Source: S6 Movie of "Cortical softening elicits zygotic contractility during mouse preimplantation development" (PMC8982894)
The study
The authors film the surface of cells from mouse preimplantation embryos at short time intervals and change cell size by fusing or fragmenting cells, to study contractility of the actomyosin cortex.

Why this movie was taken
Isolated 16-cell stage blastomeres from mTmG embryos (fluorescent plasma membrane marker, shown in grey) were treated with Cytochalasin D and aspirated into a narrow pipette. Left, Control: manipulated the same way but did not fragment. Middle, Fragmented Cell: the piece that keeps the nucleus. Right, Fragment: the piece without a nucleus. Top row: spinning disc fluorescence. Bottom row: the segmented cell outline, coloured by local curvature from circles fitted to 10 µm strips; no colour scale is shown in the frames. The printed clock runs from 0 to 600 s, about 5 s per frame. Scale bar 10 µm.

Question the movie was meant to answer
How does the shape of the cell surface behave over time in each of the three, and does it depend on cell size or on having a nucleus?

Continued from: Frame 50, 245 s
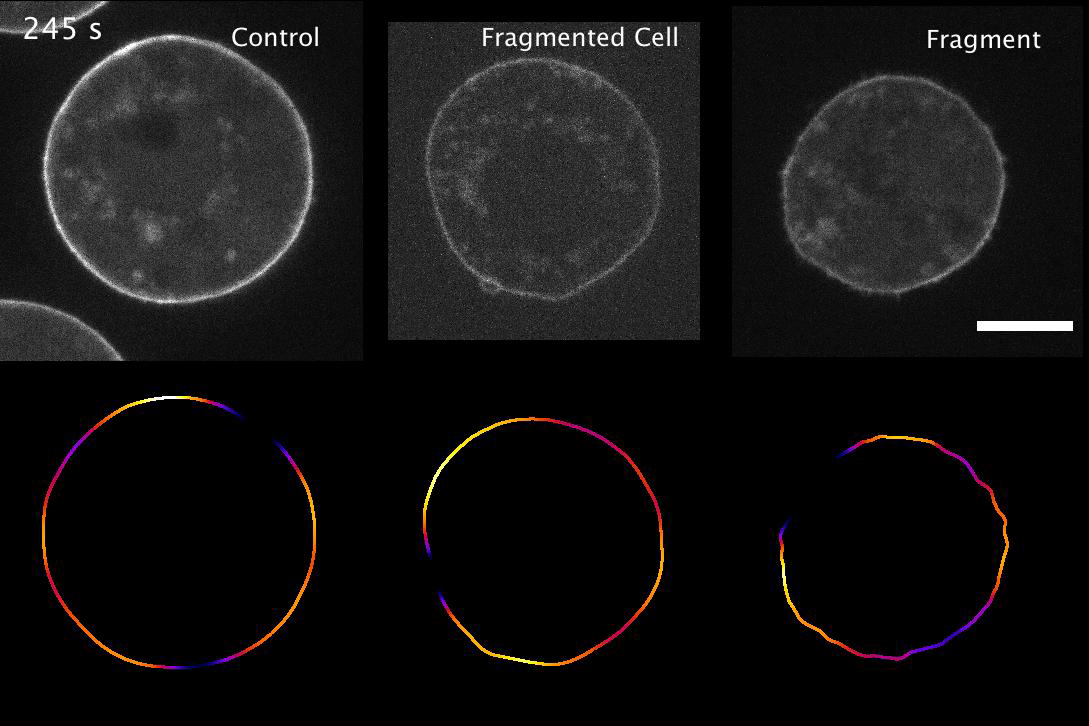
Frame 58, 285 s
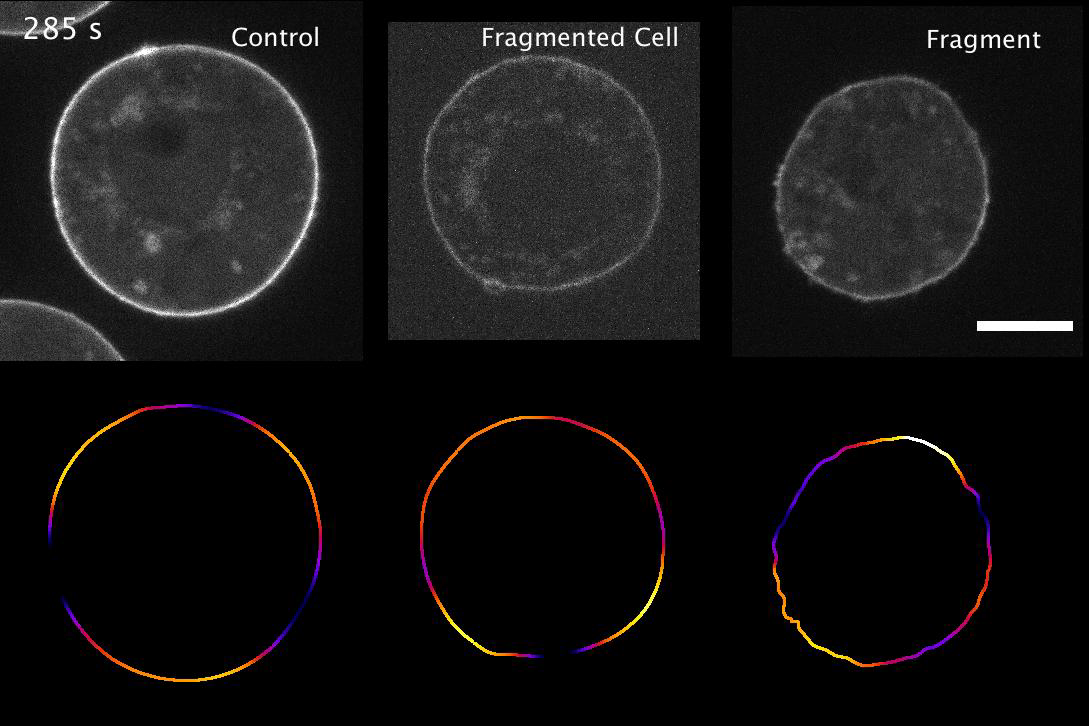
The nucleated Fragmented Cell shifts its contraction to the underside. The lower-left flank loosens from about 250 s, ending its plateau, while the underside flattens from about 260 s and is strongest by 285 s, erasing the corner that stood there. The cortex beside the bleb stays curved, so actomyosin pull did not sweep smoothly across from the lower-left flank. It may have re-formed, or it may have slid about 5 µm from the lower-right flank, which was already flat at 230-245 s; the bend beyond that flank follows by about 2 µm the same way.

The Control finishes its roll and rounds up almost completely by 260 s, then flattens again at its left flank, top and lower-right side, with bends between. This resembles its three-sided shape near 185 s, about 100 s earlier, supporting repeated contraction, although the protrusion returns to the section as the cell drifts.

The anucleate Fragment makes a brief underside contraction at about 260-270 s, with a sharp corner beside it that is gone by 280 s. Its right flank flattens meanwhile, and the top bends sharply between two flattened flanks, so it narrows slightly and lengthens. Its internal membranes change between 270 and 280 s, so rolling or focal drift may exaggerate the switch.

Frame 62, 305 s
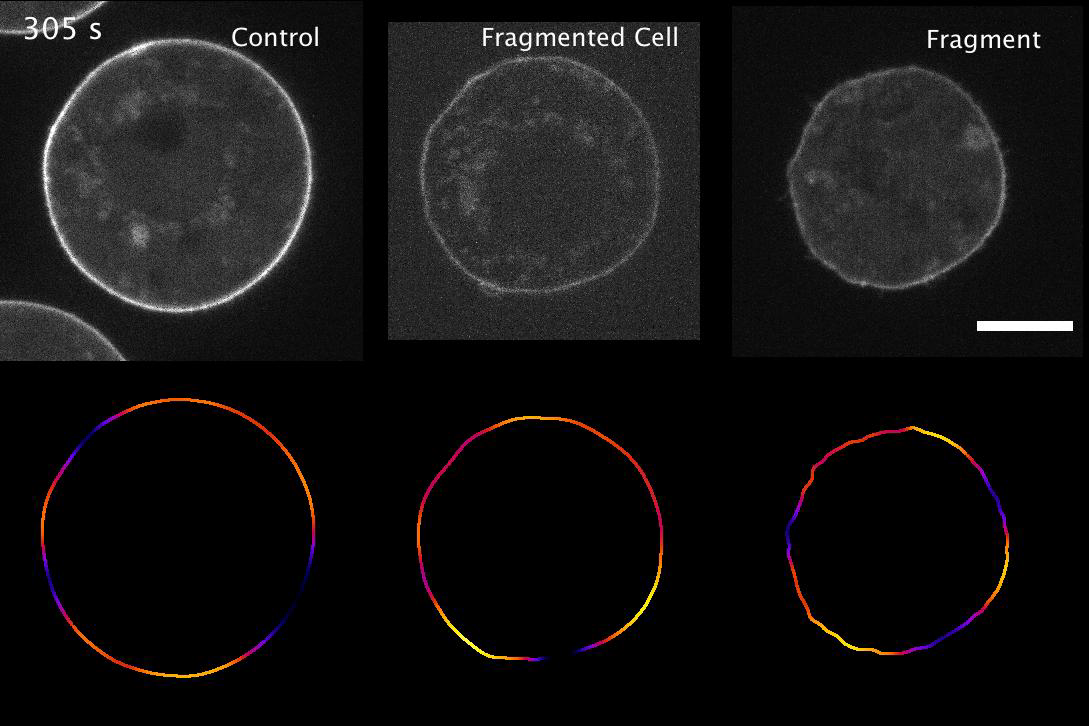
The Control cortex moves its pull around the left side. The flattened flank there rounds up by 305 s, while cortex above it, a bend at 285 s, flattens from about 300 s and a second flat stretch remains below. Contraction may have spread both ways from one site and faded at its centre, which would fit the lack of fixed direction. The top releases, while the lower-right side stays flat. The cell shifts about 1 µm and its internal membranes change, so drift may contribute.

The nucleated Fragmented Cell holds its underside contraction between two bends, another plateau in place, while its upper-left flank flattens mildly and the right flank eases.

The anucleate Fragment releases its top bend as the upper-left flattening narrows toward the left side. Its right flank stays flat and a bend forms below it by 300-305 s. Internal membranes change abruptly by 305 s with about 1 µm of drift, so the final rearrangement is less certain. A small corner interrupts the left side, even though the 10 µm fit reads it as flat.

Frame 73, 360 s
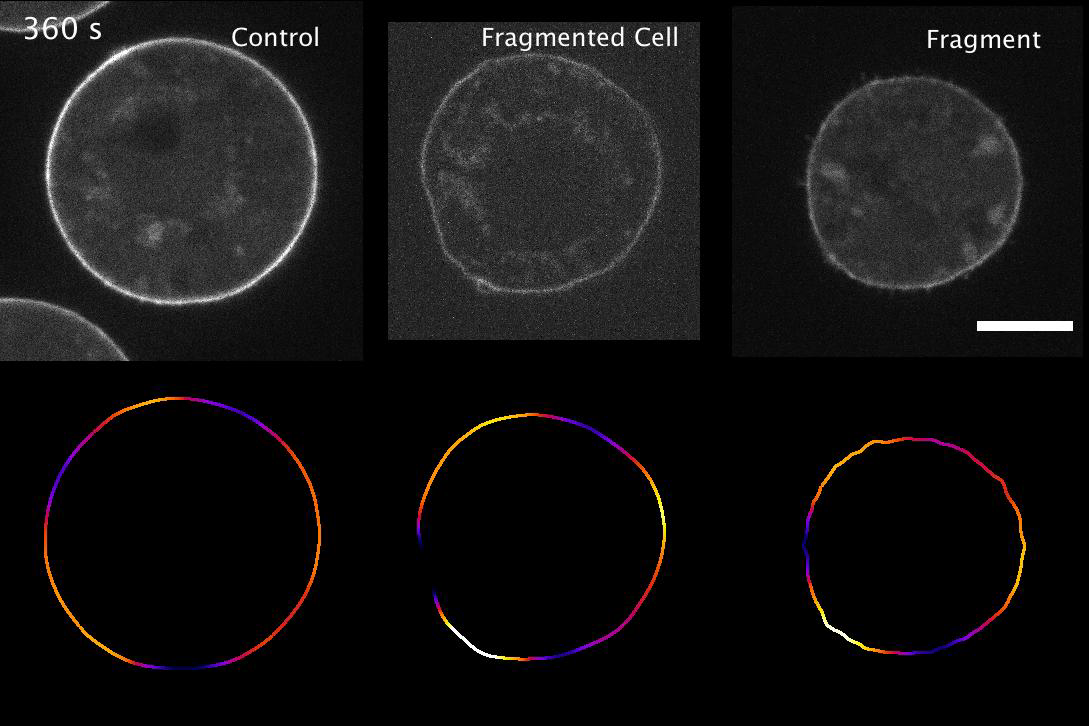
The nucleated Fragmented Cell contracts again at its lower-left flank without first giving up the underside. The flank flattens from about 315-320 s, deepens nearly in place and looks slightly dented by 360 s, while the underside stays flat until about 350 s before easing. The upper-right side flattens too, with tighter bends between, probably where actomyosin pull on several sides pushes out the softer cortex. The flank's last strong contraction peaked about two minutes earlier, near 235 s, and a weaker one some 90 s before that, so one site is recruited repeatedly but at uneven intervals. Underside and flank can now contract together, rather than handing over.

The Control's lower-right flattening seems to split around 325 s, with flat stretches reaching the underside and, by 340 s, the upper right. With the upper-left side these make another three-sided shape, easing by 360 s. The protrusion exaggerates the upper-left bend while it is in section.

The anucleate Fragment keeps its left flank flat, while a lower-right contraction, strongest near 340 s, moves to the underside by 360 s. This resembles propagation without a nucleus, although about 2 µm of drift and changing internal membranes leave rolling possible.

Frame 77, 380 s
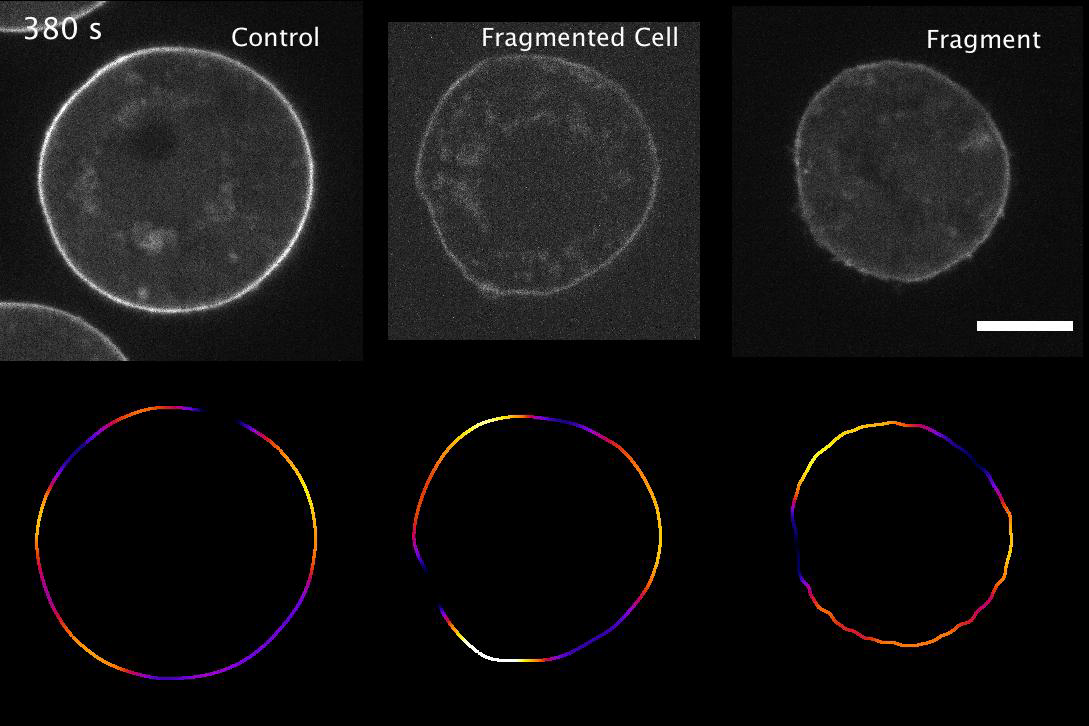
The anucleate Fragment ends one contraction and starts another within 20 s. Its underside flattening fades by 370 s as the lower-left bend softens, without travelling on around the cell, which weakens my propagation reading. Its upper-right flank then flattens steadily, its left flank flattens again after easing, and the cortex between them bends at the upper left by 380 s. Actomyosin probably re-formed away from the old site, although about 2 µm of drift and fading internal membranes leave rolling or focal drift possible.

The nucleated Fragmented Cell keeps its lower-left contraction, still slightly dented, but the flattening and the bend below it creep about 2-3 µm toward the bleb. Its upper-right flattening creeps 3-5 µm toward the top in the same rotational sense, tightening the bend ahead, and its lower-right side flattens. The internal membranes do not turn, so the pattern of pull, rather than the cell, is moving. Pull on three sides now makes it more angular.

The Control renews its three-sided deformation. Its upper-left and upper-right flattenings both move toward the top, while underside flattening peaks near 370 s and spreads to the lower right. Because a similar shape appeared near 340 s, this shape alone is a poor timer of the 100 s interval I suggested.

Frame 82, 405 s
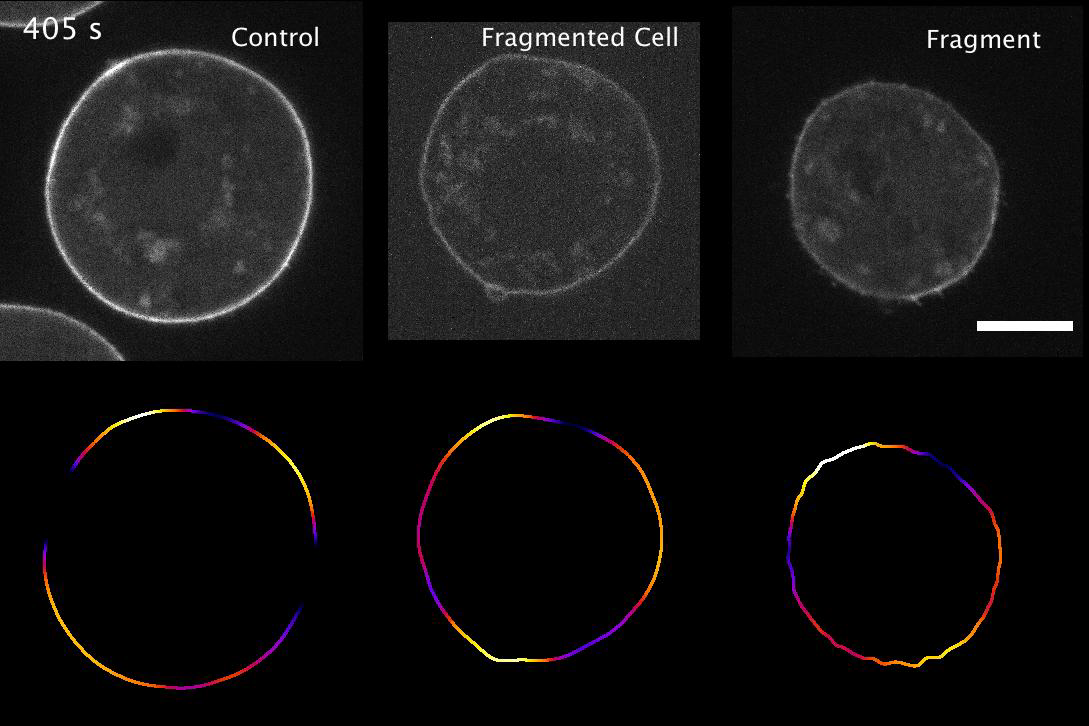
The Control cortex shifts its pull to opposite flanks and squeezes the cell across its width. The upper-left flattening travels roughly 5-6 µm down to the left flank, while the lower-right flattening climbs about 6 µm to the right flank as the underside rounds up. Both move in the same rotational sense, as actomyosin pull probably builds ahead and fades behind, while the internal membranes turn only about 2°, so the pattern circles the cell rather than the cell rolling. Top flattening peaks around 390-400 s, then eases. The cell narrows and lengthens by nearly 1 µm, and the relaxed upper-left cortex bulges into a sharp bend by 405 s.

The nucleated Fragmented Cell releases its lower-left flank after a plateau; the dent fills in and bends on both sides soften. Its upper-right and lower-right flattenings persist, so regions relax independently.

The anucleate Fragment contracts most strongly on its left and upper-right flanks at 385-390 s, sharpening the bend between them. The left then eases while the upper right holds, although 2 µm of drift and changing internal membranes leave rolling possible.

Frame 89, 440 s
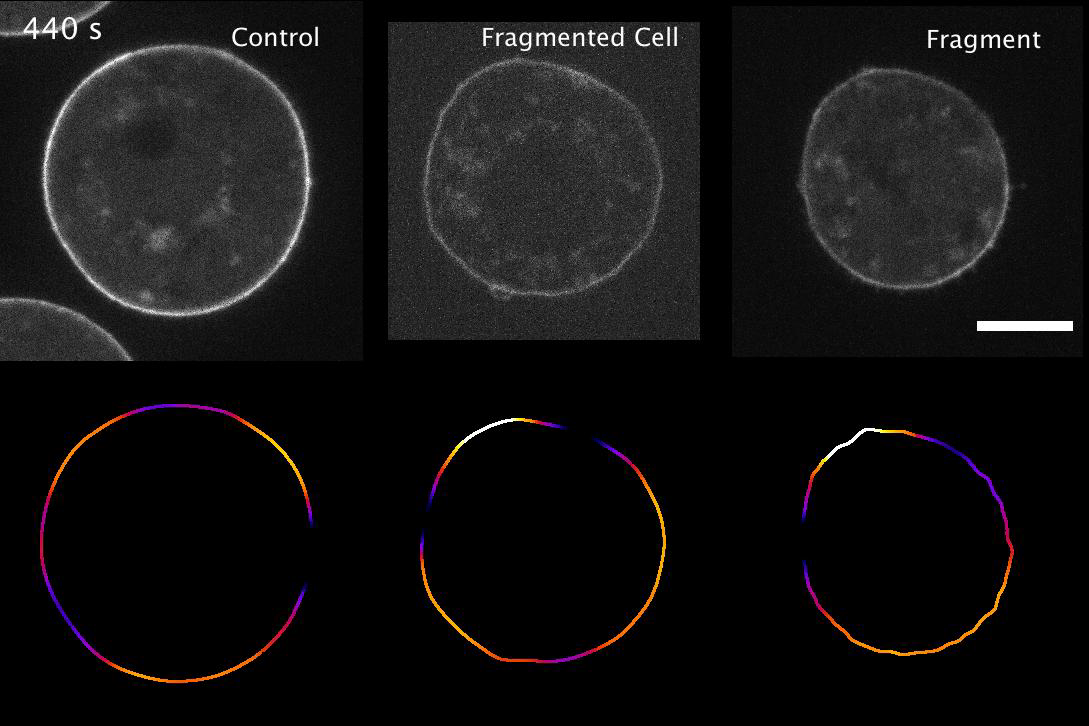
The nucleated Fragmented Cell moves its pull off the lower-left flank and up onto the left side. As the lower-left cortex rounds up, the left side, roughly 9 µm away and so far only slightly flat, flattens strongly by 425 s. The lower-right flattening drifts toward the underside and weakens, in the same rotational sense, while the upper-right flattening deepens in place. The bend caught between the left and upper-right pulls sharpens. The bleb stays put, so rolling in the plane cannot explain this. The cortex between the two left-side sites does not flatten in turn, so actomyosin probably re-formed its pull there rather than sweeping smoothly.

The Control squeezes hardest at 410-420 s, with flat flanks and a sharp upper-right bend. The left then releases by 435-440 s, leaving flattening at the lower left and the top; the right flank holds.

The anucleate Fragment intensifies its upper-right contraction, widest around 420 s, and flattens its left flank again after the easing I noted. The upper right then regains curvature while the left stays flat, so its regions also relax separately without a nucleus. The tight bend traced at the underside near 415-420 s is a thin surface projection; drift and changing internal membranes leave rolling possible.

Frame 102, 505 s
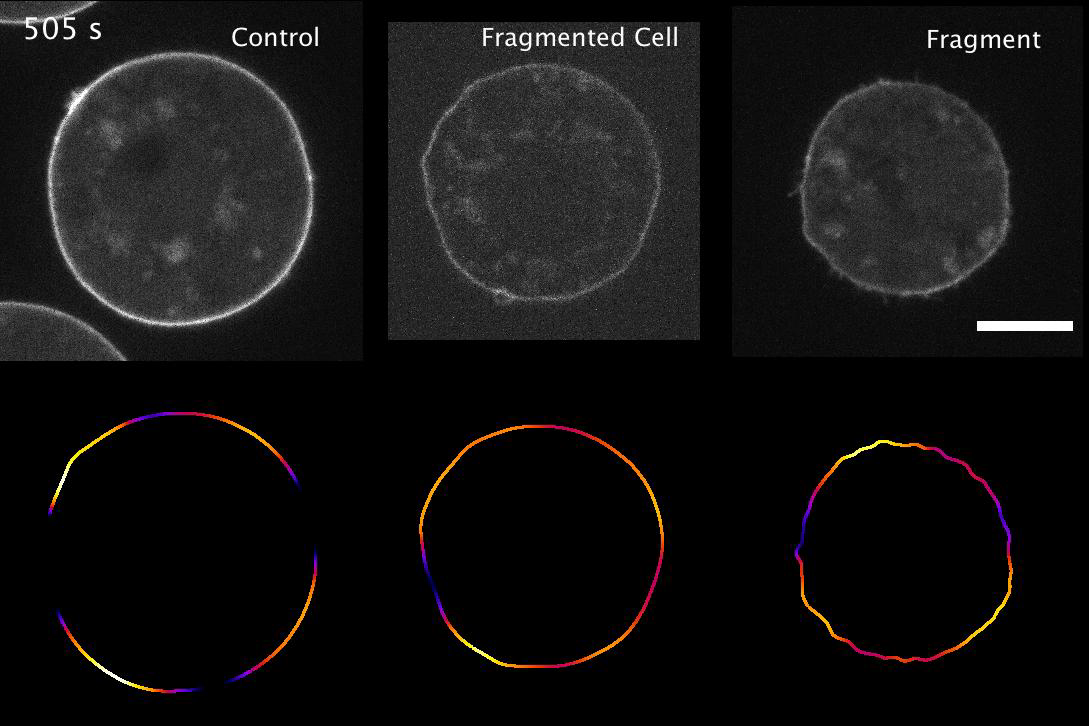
The Control cortex releases one round of contraction and builds another. Its right-flank and lower-left flattenings probably close in on the underside, where one flat stretch remains by 470 s while the cell is otherwise nearly round. The cell also rolls about 14° in this interval, but against the right-flank travel, so rolling does not create that shift. Both flanks then flatten strongly from 485-495 s, and by 505 s a sharp lower-left bend lies between the left and underside pulls. This comes about 90 s after the squeeze at 410-420 s, though the returning protrusion exaggerates the upper-left bend.

The nucleated Fragmented Cell is squeezed mildly between its left and right sides around 470-480 s, about 5% longer than wide, and rounds up by 495 s. It then pulls its lower-left flank flat, leaving a corner above it. Onsets at this flank were near 200, 320 and now 495 s, too uneven for a single period at one site.

The anucleate Fragment re-tightens its upper-right and left flanks, narrowing toward a bent top around 485 s, then relaxes by 505 s. That is about 65 s after its previous upper-right peak, so it still renews contraction without a nucleus. Drift and changing internal membranes leave rolling possible.

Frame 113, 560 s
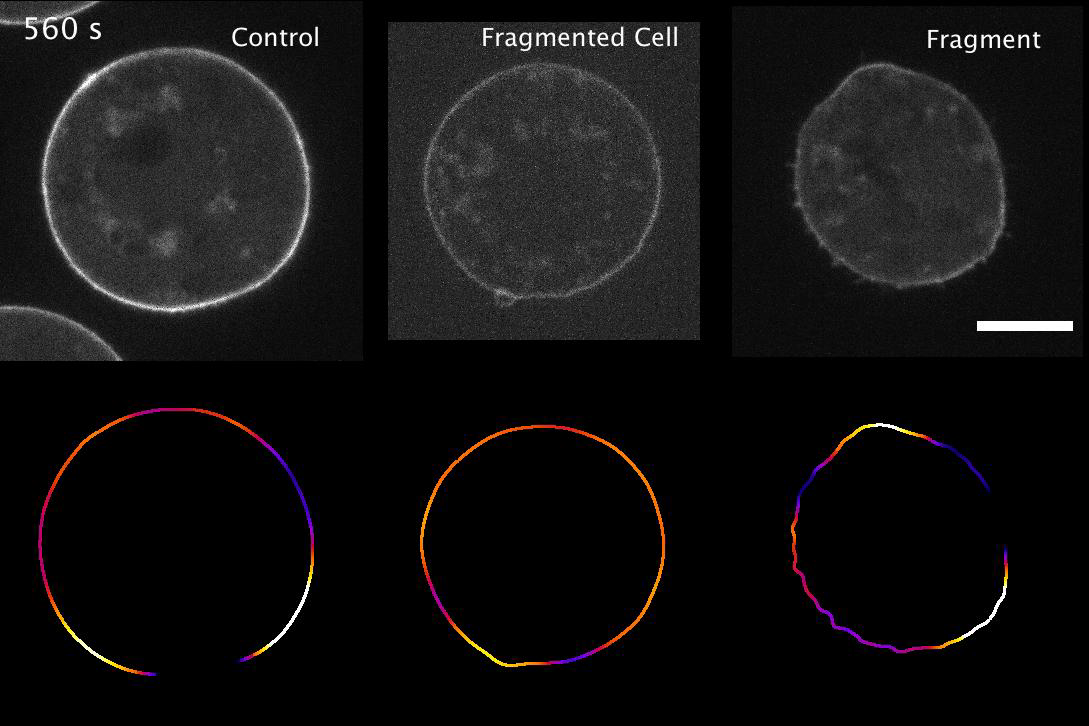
The anucleate Fragment builds one of its strongest contractions so far. Its upper-right flank flattens steadily from about 515 s and is nearly straight by 560 s, with tight bends at the top and, from 540 s, the lower right, probably where pressure bulges softer cortex. Its left flattening shifts to the upper left, so the Fragment lengthens obliquely. Upper-right contractions near 420, 485 and now 560 s make nucleus-independent repetition more convincing, although about 1.5 µm of drift and fading internal membranes leave rolling possible.

The nucleated Fragmented Cell holds its lower-left pull until about 530 s, then releases it while the underside flattens mildly beyond the bleb. This repeats the order seen at 250-285 s, but more weakly.

In the Control, right-flank flattening climbs roughly 8 µm to the upper right by 530 s, then eases and slips partly back. The left flank releases after 540 s. Underside pull fades, then re-forms by 540 s between sharpening bends, shortening the cell by nearly 1 µm. The upper-left bend softens partly because the protrusion leaves the section.

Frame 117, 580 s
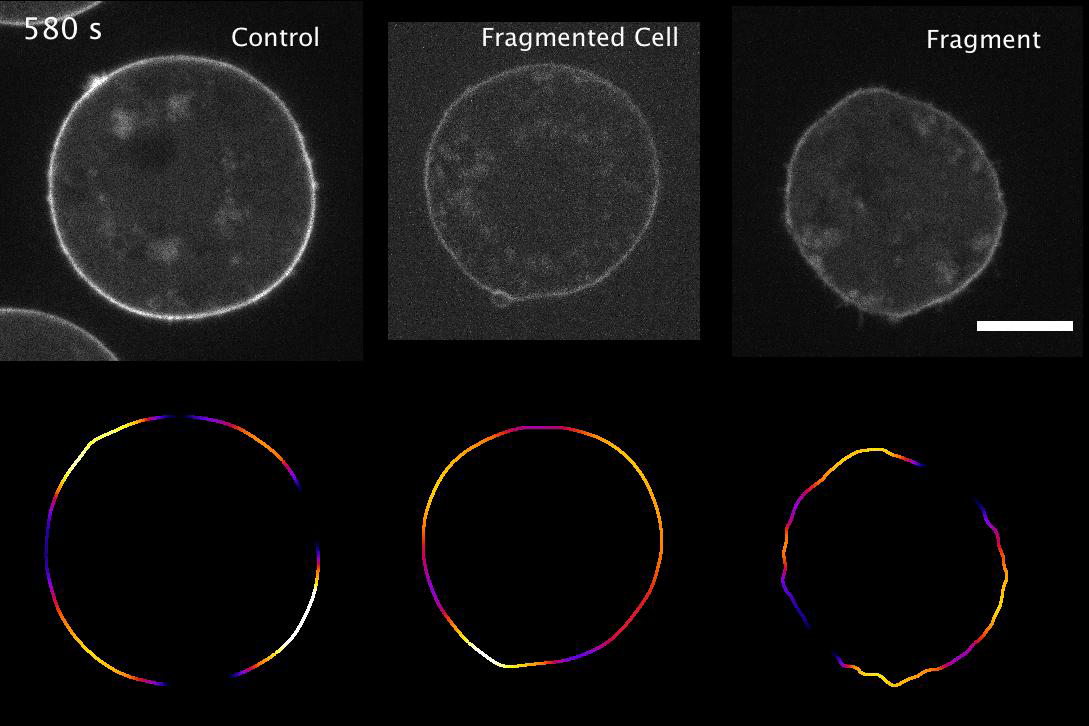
The anucleate Fragment partly releases its strong upper-right pull while a new contraction forms on the opposite side. Its lower-right bend softens from 570 s, and the remaining flattening is centred higher, toward the top. Its lower-left flank flattens from 565 s and is strongest by 575-580 s, as the upper left regains curvature. Cortex between those left-side sites stays curved, so actomyosin probably re-formed its pull rather than sweeping smoothly. The Fragment drifts nearly 3 µm and its internal membranes change markedly, so rolling or focal drift may explain part of this.

The Control releases its upper-right flattening by 565-570 s, then flattens again at the left flank and top while the underside stays flat. Its lower-left bend relaxes, but the lower-right bend persists. The abrupt right-flank flattening at 580 s is a single-frame change beside a tiny surface irregularity, so I would not yet call it a contraction. The returning protrusion exaggerates the upper-left bend.

The nucleated Fragmented Cell stays mostly quiet: its lower-left and underside pulls remain mild, with the bend between them tightening at the bleb.

